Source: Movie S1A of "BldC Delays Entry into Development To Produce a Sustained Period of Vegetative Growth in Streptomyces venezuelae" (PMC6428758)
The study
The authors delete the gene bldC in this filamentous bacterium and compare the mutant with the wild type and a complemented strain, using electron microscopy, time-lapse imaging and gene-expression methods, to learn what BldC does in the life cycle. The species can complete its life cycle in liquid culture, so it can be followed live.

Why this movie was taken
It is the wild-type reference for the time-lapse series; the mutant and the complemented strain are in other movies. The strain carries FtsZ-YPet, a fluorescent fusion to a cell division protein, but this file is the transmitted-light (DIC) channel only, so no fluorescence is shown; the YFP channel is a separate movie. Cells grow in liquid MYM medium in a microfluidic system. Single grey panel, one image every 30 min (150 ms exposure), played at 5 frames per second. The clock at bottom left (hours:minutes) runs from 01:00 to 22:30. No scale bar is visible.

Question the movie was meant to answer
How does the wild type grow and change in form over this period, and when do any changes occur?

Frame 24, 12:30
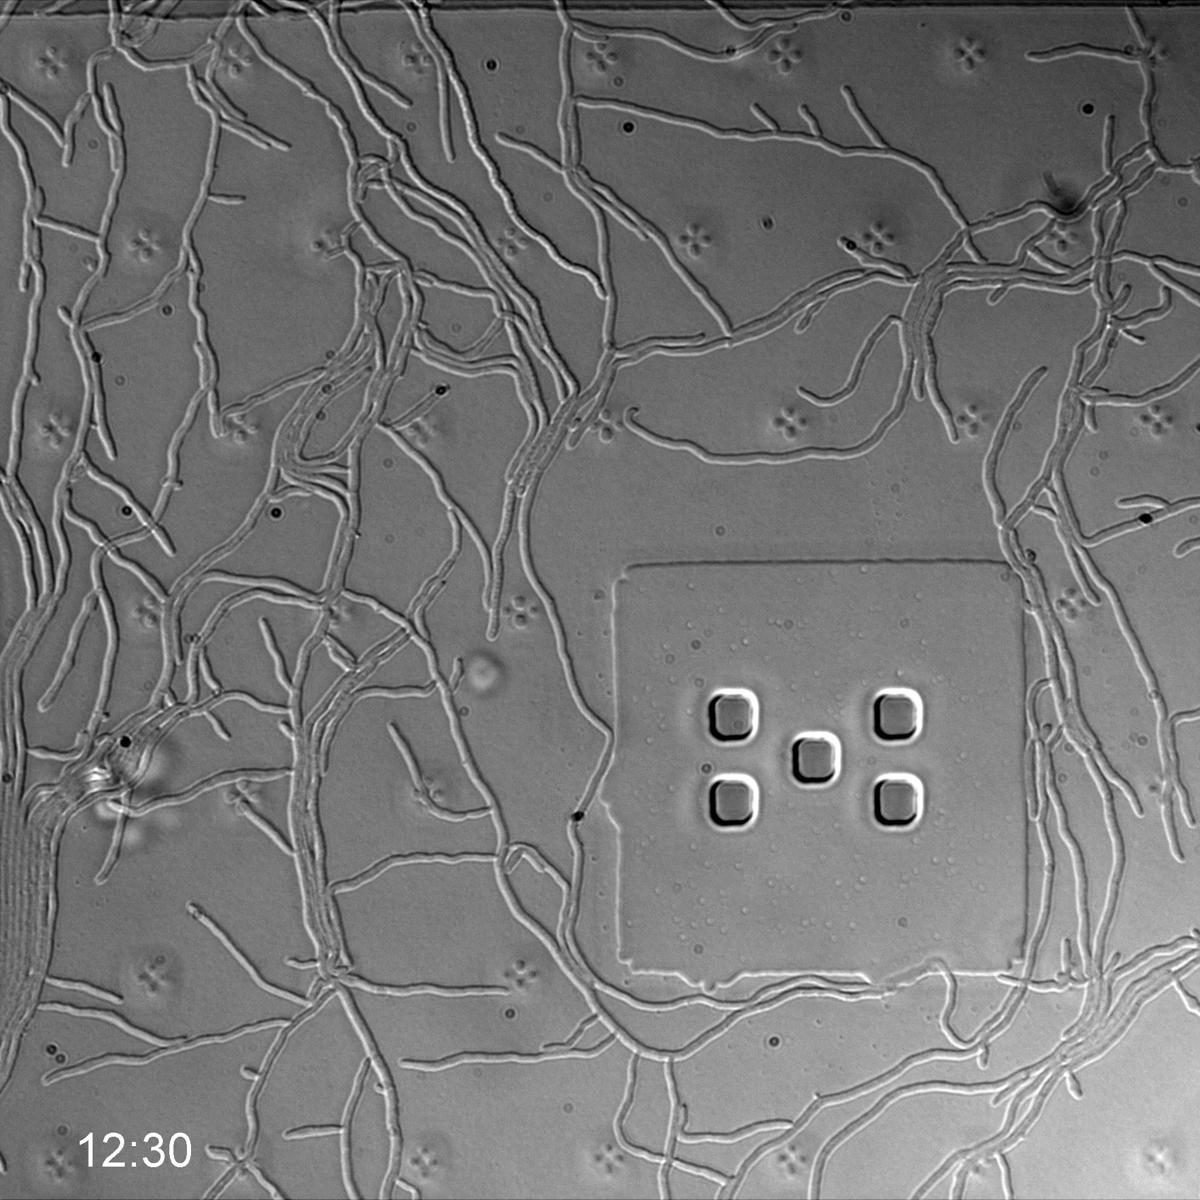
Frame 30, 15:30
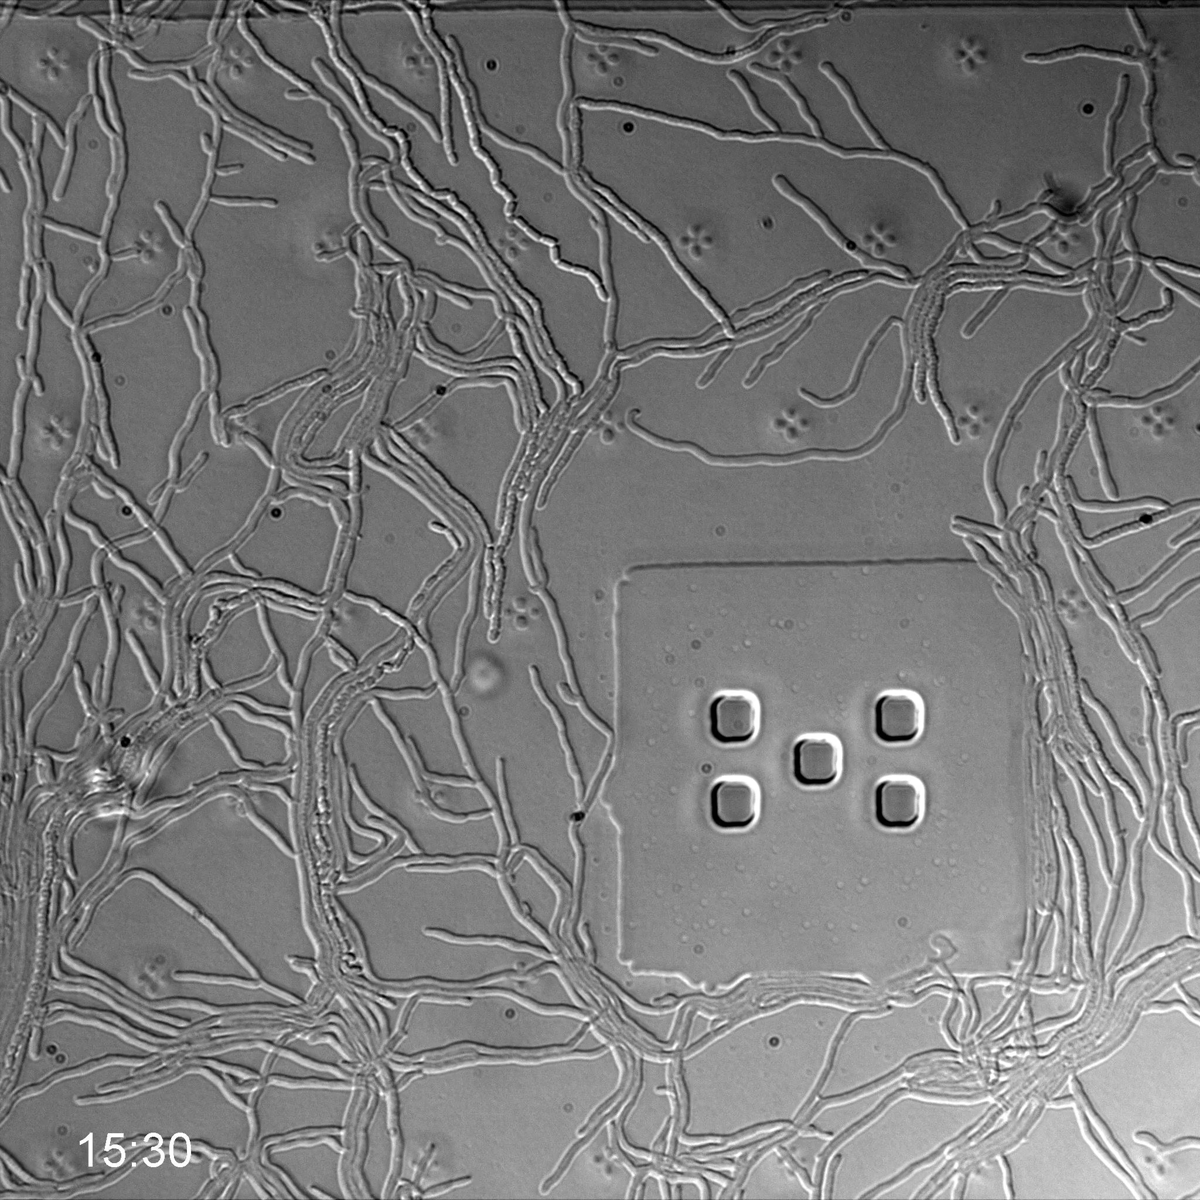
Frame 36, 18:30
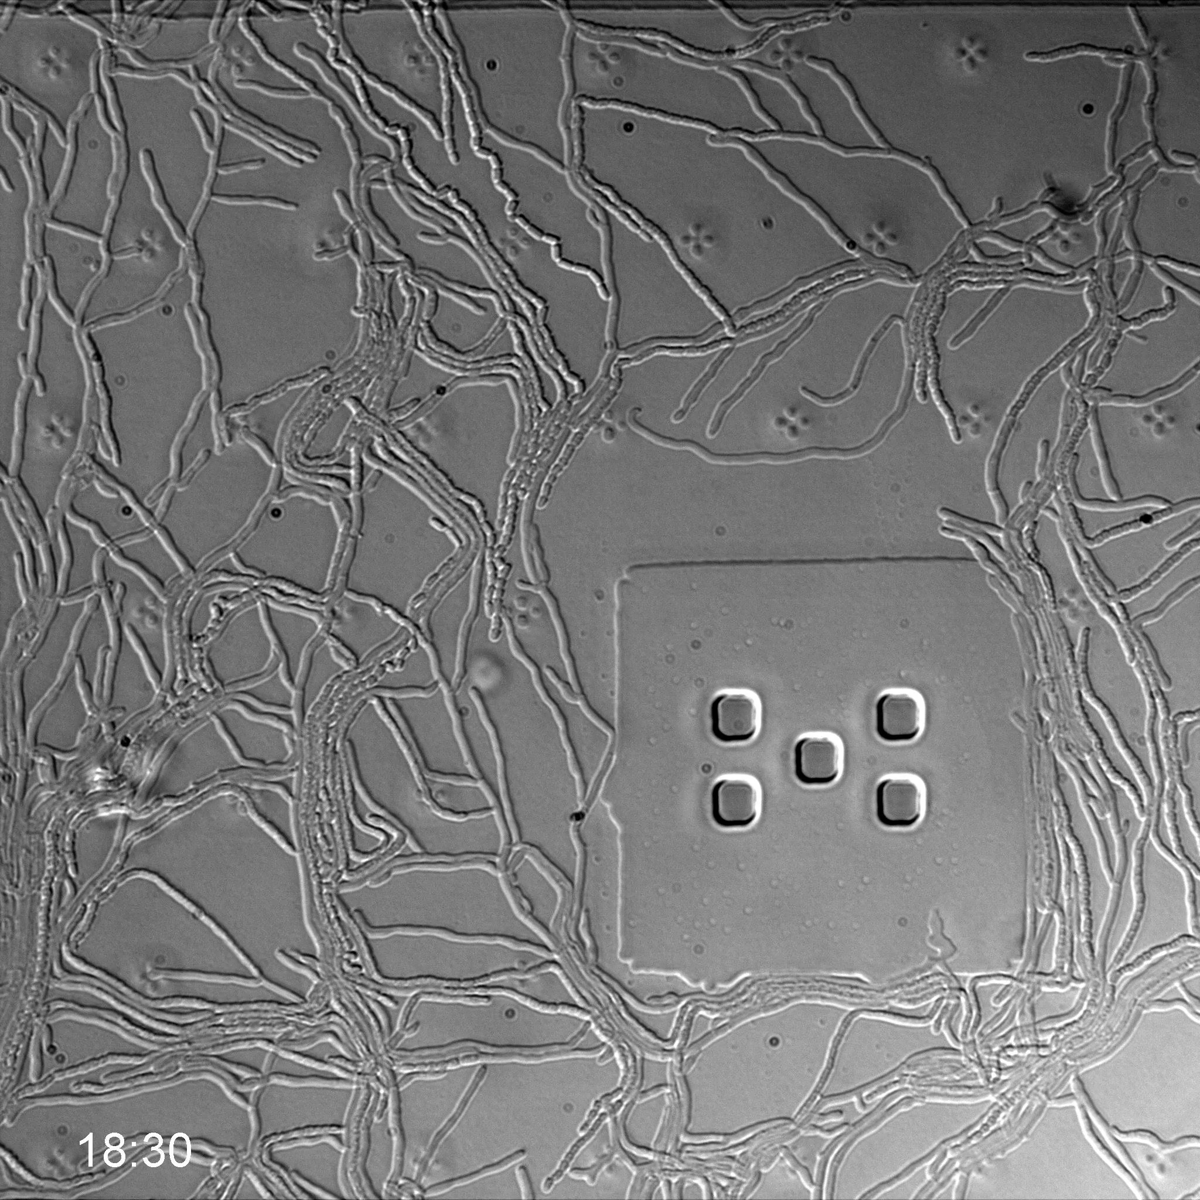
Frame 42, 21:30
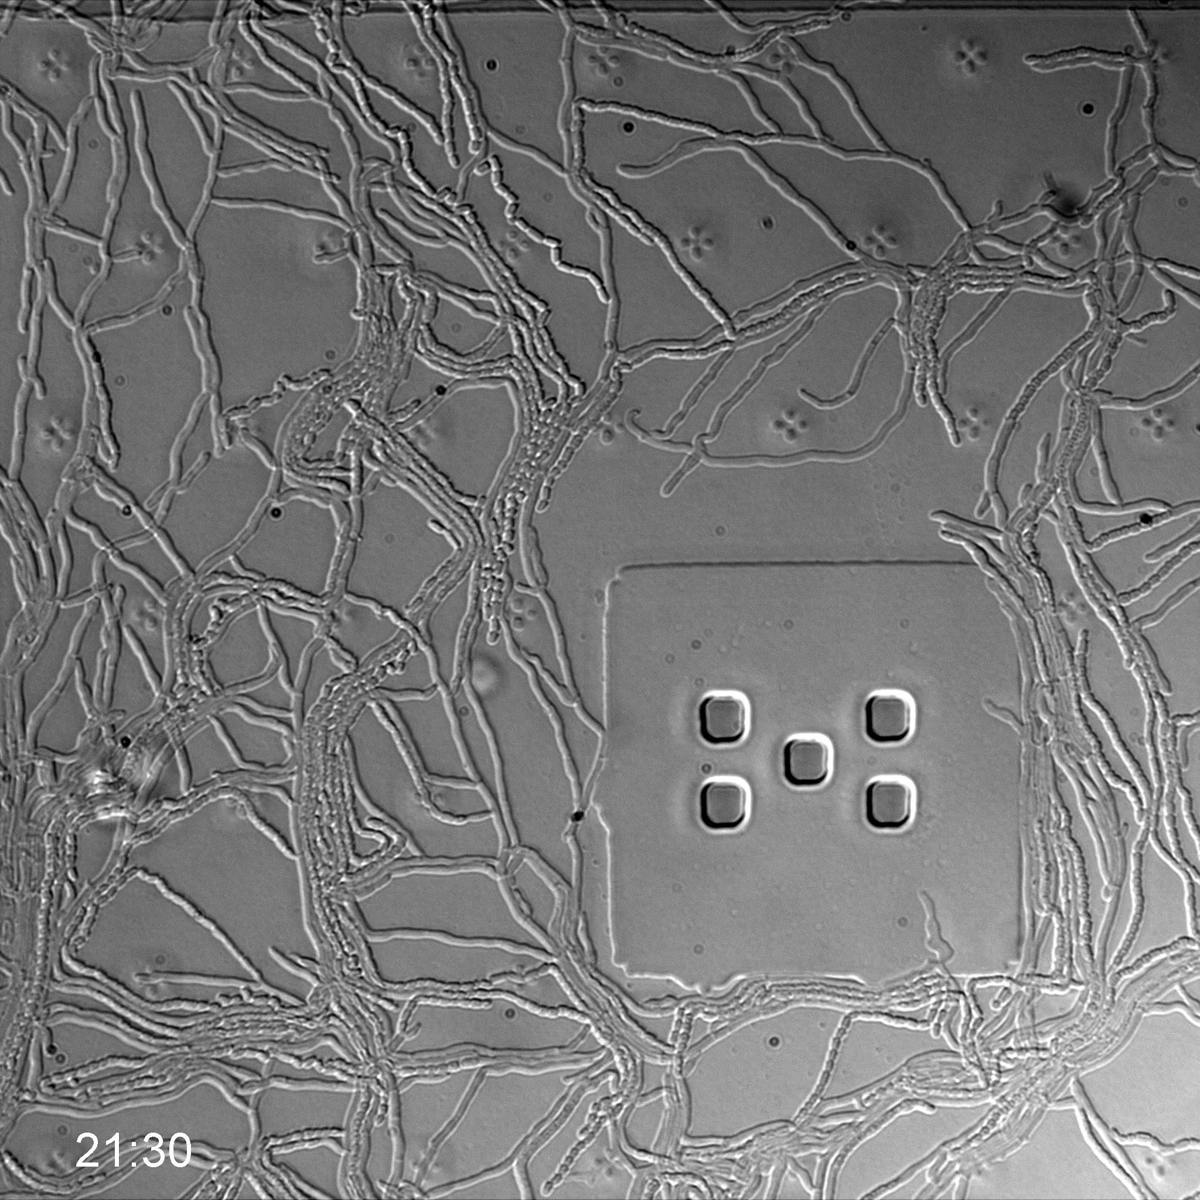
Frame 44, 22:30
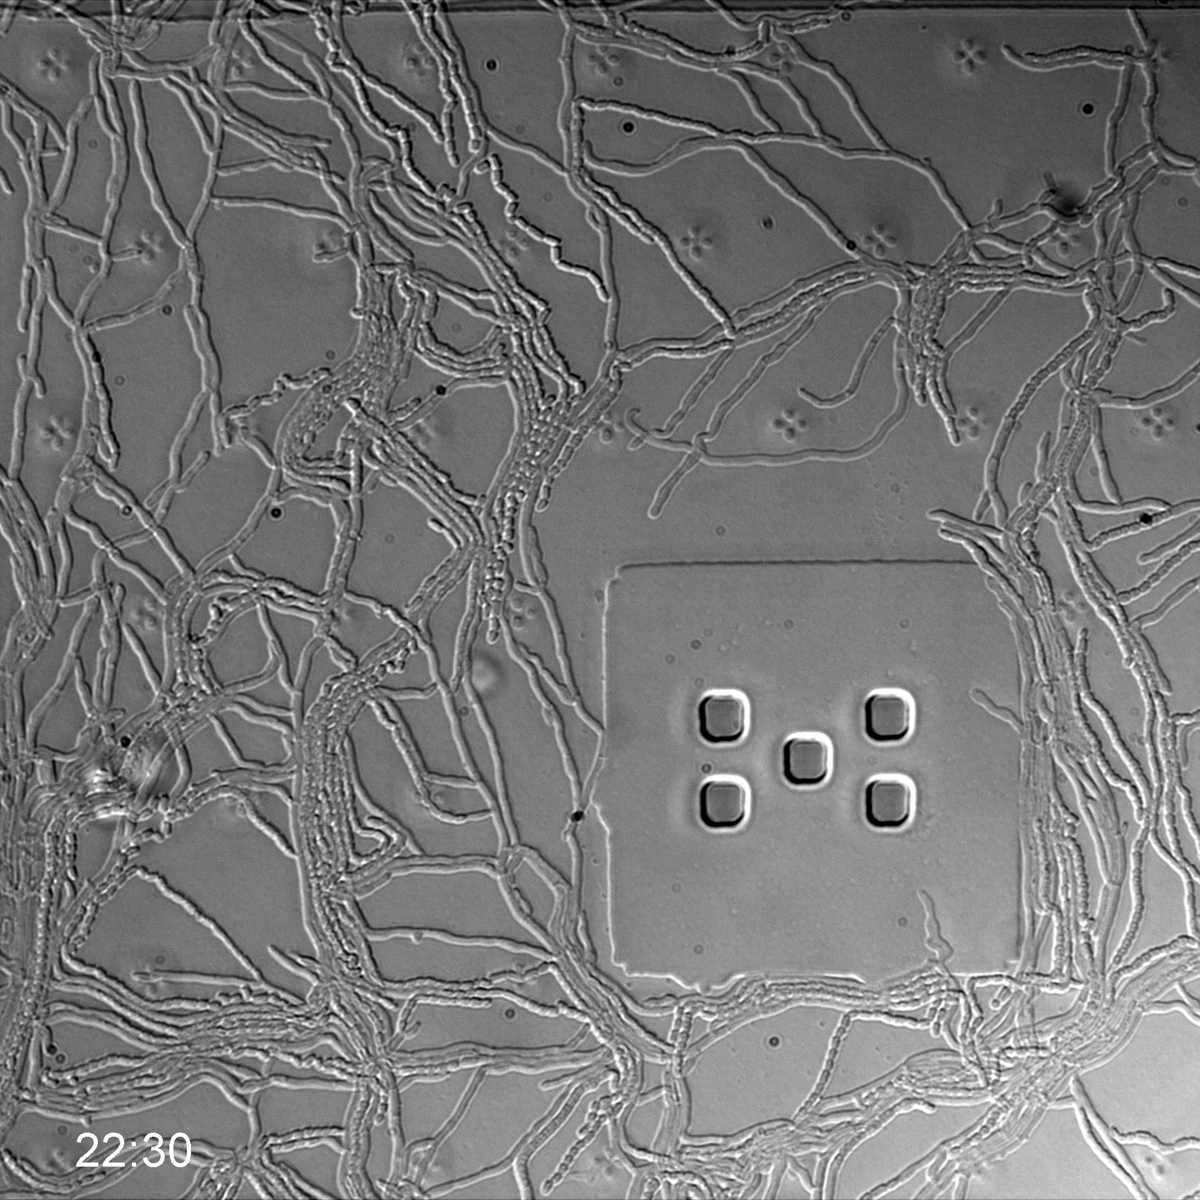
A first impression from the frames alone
A late-born hypha beads within about 5-6 h while much older isolated hyphae still look smooth. Seen: a tip enters the open space below the pad at about 15:00, joins the bundle by about 16:00-16:30, looks smooth at 17:30-18:30 and is beaded by 20:00-21:30. Long hyphae crossing the open upper right, some present by 09:30, still look mostly smooth at 22:30. So hyphal age in itself does not set the time of visible septation. Inference: joining a dense bundle, compartment ancestry or local nutrient and signal level may matter more. Smooth DIC outline does not exclude FtsZ ladders in the older hyphae, so the contrast needs the YFP channel.

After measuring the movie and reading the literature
Some late threads sporulate while older threads do not
In one field of this spore-forming bacterium, one late thread lined up its division rings about 2 hours after it grew, while two much older tips never did, but of 18 thread tips followed only 8 formed rings and neither being a tip nor being crowded told which.

Streptomyces grows as branching threads that later lay down ladders of FtsZ rings and become spore chains. The first reader saw a late branch bead within hours while much older hyphae stayed smooth, and proposed crowding, ancestry or local signals over age.

What failed comes first. I expected the published rule, that tip compartments ladder, to sort the hyphae. It does not: of 18 wild-type tips traced by hand, 8 laddered and 10 did not. Cross-walls, viability and signals cannot be tested in these movies.

The late branch is real. It emerges at 14:30, reaches the bundle by 15:30-16:00 and is beaded by 18:30-19:30. In YFP its ladder is present by 16:30-17:00 along the whole section, 2-2.5 h after emergence. That delay is ordinary: 7 of 8 laddering tips took 1.5-2.5 h.

The older comparison is mixed. The distal part of the top upper-right hypha laddered at 11:30-12:00, five hours before the late branch, which meets the reader's stated refutation for that hypha. Its older base kept scattered rings, and two other old tips never laddered and faded to background. So age does not settle the outcome.

Age is not irrelevant either, and this goes against the reader. By birth frame, 0 of 2 tips born by frame 16 laddered, 7 of 8 born in frames 17-22, and 1 of 8 born later, the late branch itself. Tips were chosen for visibility, so this window is provisional; whole-field maps show a weaker trend.

Crowding is not supported by the traced tips: median crowding near birth was 0.21 in laddered and 0.20 in unladdered ones, and a crowded tip, G, never laddered. Patch maps point the other way but are biased by overlap. The late branch did ladder with its bundle, so a local influence on that one is not excluded. An open-space loop in the complemented strain, which I first used against crowding, is too irregular to count as a clean ladder.

The source paper describes ladders and cross-walls but gives no per-hypha timing. The BldO paper already states that many wild-type hyphae had not differentiated by 24 h. The heterogeneity is therefore known; only these counts are added. Fading without a ladder was seen in 2 of 10 unladdered tips and may just be an end to FtsZ production.

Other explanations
1. Joining or lying in a crowd triggers it. For: A ladders with its bundle (crowding 0.54 at frame 32); ever-laddered fraction rises with density in patch maps, 0.49 to 0.86 and 0.51 to 0.83, though that measure is biased by overlap. D and E lie in open space. Against: no difference near birth in 18 tips (medians 0.21 and 0.20); G ends at 0.56 crowding and never ladders. Not supported by the traced tips, not excluded: about 0.2. 
2. Age sets it. For: birth and ladder time correlate, 0.51 and 0.45, partly built in since a ladder cannot precede birth; the delay is 1.5-2.5 h in 7 of 8; birth frame separates most tips. Against: A is late and ladders, D and E are old and do not. So birth time is informative here, which goes against the reader's wording, but does not decide the outcome alone. About 0.3 as a contributor. 
3. Smooth DIC hides ladders. True of B in part; false of C, D and E. 
4. D and E are dying or out of focus. For: YFP reaches background and DIC contrast falls. Against defocus: their outlines stay sharp. Loss of expression with turnover or bleaching is as good an account; no viability marker. 
5. Medium or signal gradients under the flow of spent MYM: untested.

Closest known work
Nearest: PMC5485038 (BldO; opened at passages). Wild-type S. venezuelae with FtsZ-YPet in the microfluidic system, first ladders at 14 h and 'many hyphae had yet to differentiate even after 24 h'. Same heterogeneity; DNB medium; no per-hypha timing. 
PMC8748795 (SepX; opened at passages): Z-ladders form near-synchronously in the tip compartment after growth stops. Same whole-section onset in A and B; differs in that 10 of 18 tips here never ladder. 
PMC4852455 (ParAB; opened at passages): sporogenic branches extend 299 +/- 61 min, Z-rings clear at growth arrest, 449 min to separate spores. Same order of events; the sections here ladder 1.5-2.5 h after being half laid down, which is a different starting point. 
PMC1249576 (uneven mycelium and death in S. antibioticus): listing only, not opened. 
Left as new: only the counts for this one field.

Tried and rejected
My first reading, that tip compartments ladder and bases do not, was narrowed: only 8 of 18 tips laddered. The claim that crowding is shown not to be needed was narrowed too: the complemented open-space loop varies between 2.3 and 6.4 rings per 100 px and shows irregular rod-like segments in DIC, so it is not a clean ladder; a pad hypha there reaches 5.7. Automated maps are biased in bundles. The isolated-pixel test failed its positive control, since bright ladders exclude themselves from the mask. Pad-registered kymographs were replaced by cell-registered ones. The survey's automatic call was wrong for t15, and t3 and G2 mis-traced; these were dropped, and t13 is short (52 px, 0.5 h delay) and may be a parallel strand.

